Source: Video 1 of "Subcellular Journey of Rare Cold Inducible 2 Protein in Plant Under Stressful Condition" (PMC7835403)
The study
The authors review RCI2 proteins, small hydrophobic proteins with two predicted transmembrane domains whose expression rises under salt, cold and drought. They discuss where these proteins sit in the cell and how they might contribute to stress tolerance. The supplementary movies show RCI2 proteins of the oilseed crop camelina (CsRCI2), fused to a fluorescent protein and expressed transiently in tobacco leaf.

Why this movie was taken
It is one of six movies, each apparently of a different CsRCI2 member. From the order in the text this one is probably CsRCI2A, but the file has no descriptive caption or label. Green is the fluorescent fusion protein (GFP or YFP; which one is not stated for this file). There is a single panel and no second marker is visible. No stress or drug treatment is mentioned for it. The file has 30 frames of 512 by 512 pixels; frame interval and scale are not given.

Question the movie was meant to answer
Where in the leaf cells is the tagged RCI2 protein found, and does its distribution change over time?

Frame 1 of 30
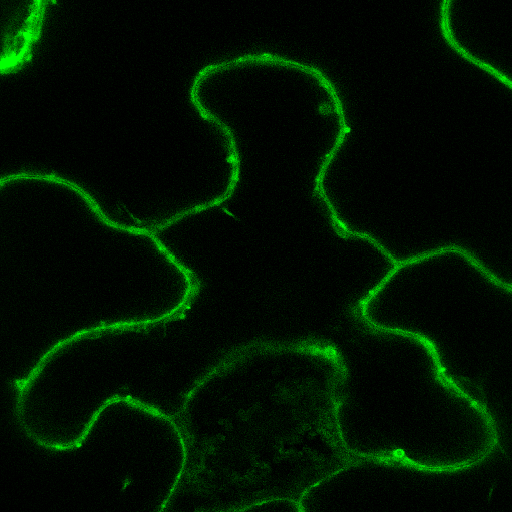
The tagged RCI2 protein sits mainly at the periphery of tobacco leaf epidermal pavement cells, whose interlocking lobes give the walls their jigsaw course. In such cells a large central vacuole presses the cytoplasm into a thin layer against the wall, so plasma membrane, cortical ER and tonoplast lie very close together. RCI2 proteins are tiny, with two predicted membrane spans, and a newly made copy would normally be inserted at the ER and trafficked onward. The movie asks where this one, probably CsRCI2A, settles and whether it keeps moving, with no stress treatment mentioned.

At the start, the fusion protein outlines the cells almost continuously and leaves the vacuole interiors dark. Stretches of paired lines fit the membranes of two neighbours on either side of their shared wall, making plasma membrane the likeliest main site, though without a second marker the other membranes are not excluded. A smaller pool marks puncta along the cortex, a small ring-shaped body with a dim centre and fine threads reaching inward, probably endomembrane compartments and cytoplasmic strands. The mottled sheet in the lower cell is probably its surface cut at a grazing angle, so its patchiness need not mean membrane domains. One frame cannot show movement.

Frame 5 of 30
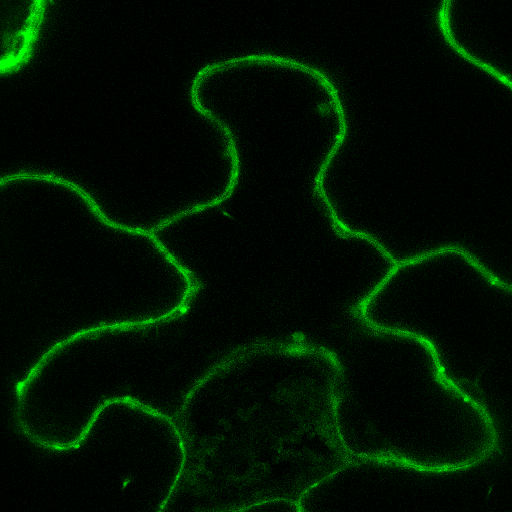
The tagged RCI2 protein is splitting into a stable peripheral pool and a small mobile one. The cell outlines hold their course and paired-line appearance, as expected if most of the protein is settled in plasma membrane, although steady brightness cannot rule out exchange within it.

The mobile pool includes ring-shaped bodies, which are probably membrane-bound compartments carrying the protein on their surface around an unlabelled lumen. One leaves the cortex beside the lower wall and stands clear of it in frame 2. In frames 3–5 only a faint body remains, a little farther inside the cell, probably the same compartment slightly out of the focal plane rather than one that has been consumed. A second travels steadily along the upper edge of the lower cell and ends up standing off it, dimmer. Some cortical puncta vanish or shift, while the round body in the upper lobe stays put, so movement is selective rather than leaf drift. In plant cells, actin–myosin streaming typically carries such organelles. Enlarged endosomes or prevacuolar compartments are candidates, but whether they deliver, recycle or degrade RCI2 is unresolved.

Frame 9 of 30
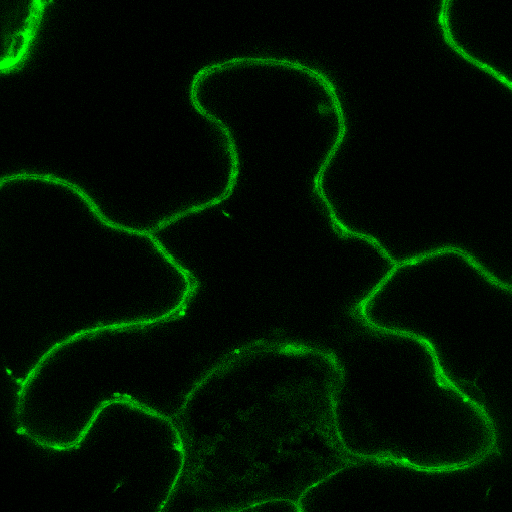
The mobile RCI2 pool is being redistributed along the cortex and into the cell interior, while the wall-following pool holds its course. On the left wall, a large bright patch lengthens, compacts and shrinks to a small remnant. A faint thread then reaches from that site into the left-hand neighbour, and a bright punctum appears beyond it, away from the wall. The thread is probably a transvacuolar cytoplasmic strand. The punctum could be a compartment carried along it by actin–myosin transport or a piece of the strand itself crossing the focal plane, and no departure from the patch was followed.

Other compartments arrive and pause: a body appears at the bend below and stays, and puncta gather on the crest of the nearby lobe. The ring-shaped body above the lower cell fades to almost nothing, probably leaving the focal plane, while the round body in the upper lobe remains, slightly dimmer. Such stop-and-go behaviour fits organelle traffic, but a punctum's arrival at the cortex does not show fusion with the plasma membrane, nor its departure endocytosis.

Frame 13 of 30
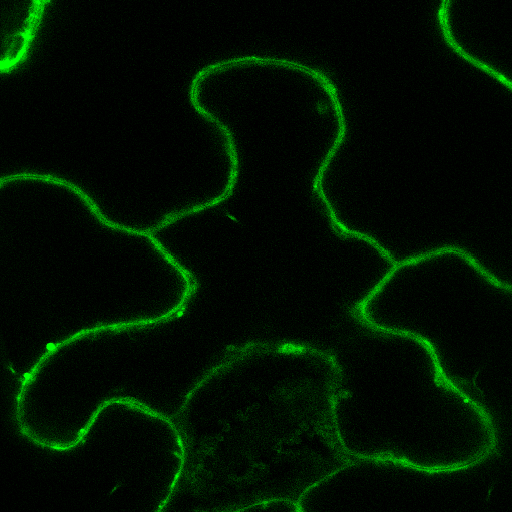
The mobile RCI2 pool keeps turning over at the cortex, and labelled material begins to build up along one stretch of it. On the left wall, a bright, compact body is absent at first, then appears abruptly in frame 12 and stays put. It sits on the left-hand neighbour's side, and arrival within one frame interval suggests rapid transport along the cortex or from another depth, rather than local growth. The remnant at the strand's base brightens nearby, so compartments may be pausing where the strand joins the cortex. The wall just below it, round the outer bend, gains about 45% in signal while keeping its place and width. The label beyond the left wall stays put and draws out along the thread, fitting a strand segment in the focal plane better than a travelling compartment.

Elsewhere, the puncta on the lobe crest disperse, one settles on its flank, and the body at the bend fades. The faint body inside the central cell drifts toward the lower cell's right wall in frames 10–11, and a small ring-shaped body stands against that wall in frame 12. They are probably one compartment that left the lower wall earlier and has crossed the cell interior. The lobe's round body is an evenly filled, fading disc, so it need not be a hollow compartment like the rings.

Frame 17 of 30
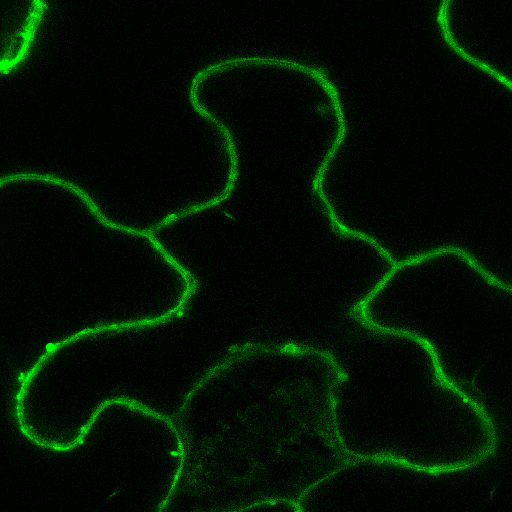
The left wall's outer bend is filling with tagged RCI2 while the strand above it is remodelled. Between frames 13 and 17 the cortical layer round the bend nearly doubles in signal, most steeply in frames 16–17, without shifting or widening, whereas the walls of the upper lobe do not brighten. Labelled cytoplasm or endomembrane is probably spreading along this cortex from the strand junction. A local change of focus is a weaker explanation because place and width hold, and insertion into plasma membrane would need a marker to show.

The remnant at the strand's base swells into a bright body by frames 14–15 while the thread becomes continuous with it, strengthening the cytoplasmic-strand reading. The body then shrinks, and by frame 17 the thread has almost gone from view, leaving a small cluster standing off the wall on the neighbour's side. The body thus shrinks as the bend below brightens, as expected if its contents move along the cortex, though that transfer was not followed.

The compact body just above stays anchored throughout, so neighbouring compartments in the same cortical layer behave independently. On the lower cell's right edge, the small ring-shaped body creeps, then moves faster toward the crest, fitting stop-and-go transport. A short projection by the lower cell's left wall brightens into a distinct punctum.

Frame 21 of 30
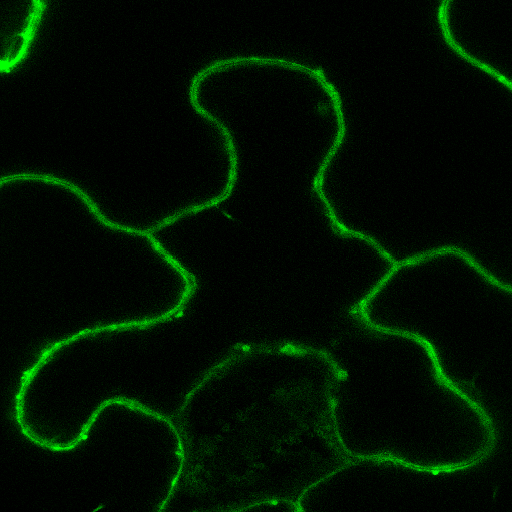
The mobile RCI2 pool on the left wall is settling back into the cortical layer, while the recently brightened outer bend holds most of what it gained. The compact body that had stayed anchored broadens from frame 18, flattens along the left-hand neighbour's side, and by frame 21 is almost indistinguishable from the wall-following signal, so its anchoring was a long pause rather than permanent attachment. The cluster below it also draws in against the wall over the same frames. Probably these compartments, or small pockets of cytoplasm holding several, are spreading out as streaming reshapes the cortex. Fusion with the plasma membrane could also absorb a body, but neither fusion nor movement out of focus can be excluded here.

Meanwhile, a small bump already present on the outer bend stands out as a distinct punctum in frame 20 and flattens in the next, while another punctum shows up on the lower flank in frame 21. The ring-shaped body on the lower cell's right shoulder has stopped, and the projection by its left wall shrinks. The rest of the peripheral pool shows no matching change, so this settling is local to one stretch of cortex.

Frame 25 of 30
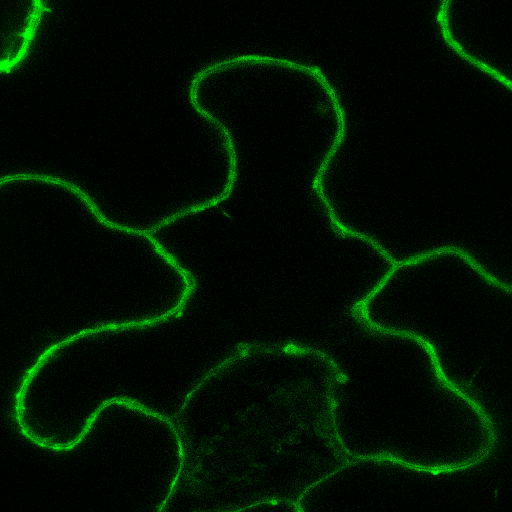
The left wall is in a quieter phase: its discrete RCI2 compartments have mostly cleared, but the outer bend keeps the brighter cortical layer it gained earlier. A diffuse haze where the anchored body had spread lingers through frame 24 and thins by frame 25, as expected of material dispersing along the cortex. The punctum on the lower flank creeps a short way along the wall in frame 22 and is gone by frame 23. That brief stay suggests a compartment caught in passing, carried on or out of the focal plane, though fusion could also remove it. The small body at the bend above persists, so clearance is selective.

On the right wall, a cytoplasmic pocket in the right-hand neighbour is collapsing. Since the first frames a faint curved membrane has stood off this wall as a low dome, with a thin strand joined near its top. The dome now dims and flattens, and the strand's foot moves closer to the wall. The curved membrane is probably tonoplast over a pocket of cytoplasm, or the envelope of a nucleus leaving focus, so a little of the RCI2 fusion probably lies on an inner membrane as well.

At the sharp bend above, a hazy pocket on the central cell's side becomes rounder and more sharply bounded without gaining total signal, so material is regrouping rather than arriving. The ring-shaped body on the lower cell's shoulder stays parked.

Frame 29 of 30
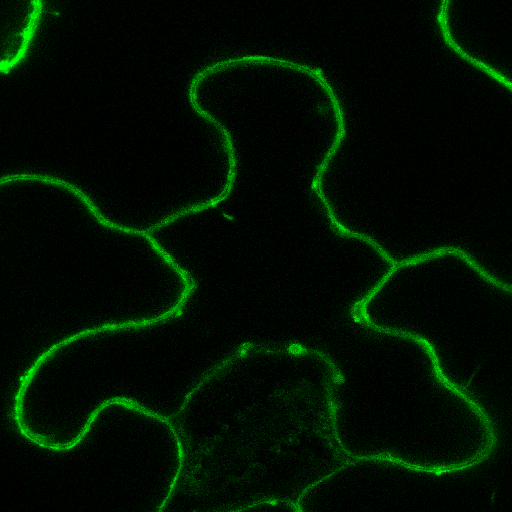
The endomembrane pool of RCI2 is still being rearranged locally, while the wall-following pool keeps its course and paired-line appearance. Inside the central cell, a faint thread near the base of the upper lobe gives way to one bright, compact spot in frame 27, then appears as a short rod in frames 28–29. Either a compartment passed along a cytoplasmic strand or the strand tilted through the focal plane; the single-frame change cannot separate these.

On the lower cell's crest, an elongated body rounds up into a ring with a dim centre, consistent with RCI2 on a membrane around an unlabelled lumen. At the right-hand bend the pocket gains about 15% in signal and resolves into two bright spots, one at its free edge and one on the wall, so labelled compartments are still collecting there. The dome on the right wall has now merged with the cortex, and the strand that had joined its top meets the wall almost directly and looks sharper, as expected if a cytoplasmic pocket drained away beneath it. The shoulder's ring stays parked.

Rearrangement with little change in the other walls supports a predominantly peripheral protein, probably at the plasma membrane, with a small mobile fraction.

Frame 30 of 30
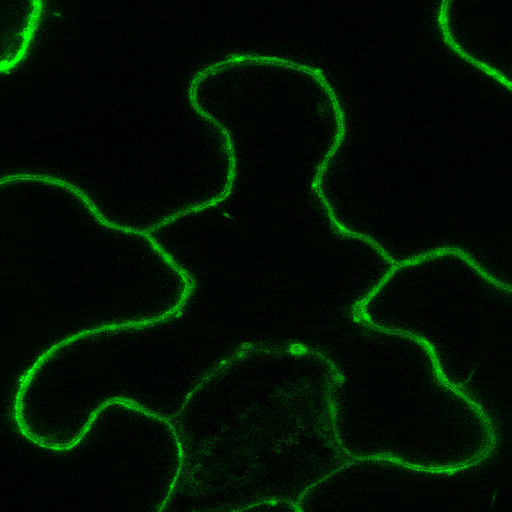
The mobile RCI2 pool is still shifting along the cortex in the last interval, while the wall-following pool does not visibly change. At the upper lobe's crest, a diffuse bright stretch gives way to a compact patch farther left that bulges slightly to the neighbour's side, probably an endomembrane body or a cytoplasmic pocket moving in the cortical layer. Small puncta become distinct on the lower cell's left flank, and its crest ring stays parked. The rod near the lobe's base shortens, fitting a strand segment tilting through focus as well as a moving compartment.

Across the movie, then, this RCI2 fusion is mainly peripheral, probably at the plasma membrane, with a small fraction on mobile compartments and inner membranes. The one lasting redistribution is local: the left wall's outer bend ends about four times brighter than it began, while most other walls fade by 10–20%, probably by bleaching or slight focus drift. Transient overexpression may enlarge the mobile fraction. A plasma-membrane marker or plasmolysis would test location, photobleaching would test exchange, and endocytic tracers would help separate uptake from delivery.

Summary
The tagged RCI2 protein, probably CsRCI2A, occupies two pools in tobacco pavement cells. Most follows the cell periphery, where the vacuole presses a thin cytoplasmic layer against the wall. Paired lines along shared walls fit the plasma membranes of two neighbours. This pool keeps its course from frame 1 to 30. A smaller pool occupies puncta, ring-shaped bodies, a domed inner membrane and probable cytoplasmic strands, and moves in a stop-and-go way typical of actin–myosin streaming.

Early on, one ring-shaped body leaves the lower wall (frames 1–2). A faint body then hovers inside the cell, and a ring docks at the lower cell's right wall in frame 12, probably the same compartment. At the left wall, a body appears abruptly in frame 12, another swells at a strand base (frames 14–15), and both merge into the cortical layer or leave focus by about frame 21. Over the same period the outer bend just below brightens about threefold (frames 9–21) and stays bright. On the right wall, a dome with a strand at its top flattens from about frame 21 and has merged with the cortex by frames 27–30. Labelled material collects at the right-hand bend in frames 26–30. The rod near the upper lobe's base changes length in one place throughout, favouring a persistent strand over a passing compartment.

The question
The movie answers this partly. The tagged protein is mainly peripheral in every frame, most likely at the plasma membrane, with a minor fraction on mobile endomembrane compartments. This fits work on other species, where most RCI2 fusions transiently expressed in onion epidermis mark the plasma membrane and single members mark internal membranes (PMC6288971). The paired lines are clear along the upper lobe in frames 9 and 17, and frames 1 and 30 show the same overall layout. Distribution does change locally: the left wall's outer bend ends about four times brighter, most of the rise coming in frames 9–17, while most other walls fade by 10–20%, probably by bleaching or slight focus drift. Whether the added signal is plasma membrane, cytoplasm-rich cortex or endomembrane is not resolved. Without a second marker, cortical ER and tonoplast are not excluded, and steady signal cannot rule out balanced exchange. The unstated frame interval prevents speed estimates, and nothing here tests a stress response.

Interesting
1. Ring-shaped bodies have labelled rims and dim centres (lower right wall, frame 1; lower cell's crest, frames 28–30). They are about as wide as the whole double-membrane wall profile, large for ordinary endosomes. They may be enlarged endosomes or prevacuolar compartments, or another organelle wrapped in labelled membrane. I am fairly confident that the label outlines a dark core, but not of their identity. Rab5 or Rab7 markers, FM4-64 uptake, wortmannin and plastid autofluorescence could test this.

2. The outer bend brightens as bodies at the strand junction above it shrink and flatten (frames 13–21), with the wall keeping its place and width. Strand junctions may feed labelled material into nearby cortex. Confidence is moderate, because no body was followed into the bend and focus could contribute. Fast volumetric imaging with plasma-membrane and actin markers, with and without latrunculin, would help.

3. The curved membrane standing off the right wall (frames 1–20) carries label clear of the plasma membrane, with a strand at its top. It may be tonoplast over a cytoplasmic pocket, or a nuclear envelope. Confidence that some protein lies on an inner membrane is moderate; out-of-plane membrane could mimic it. Tonoplast, ER and nuclear markers would settle it.

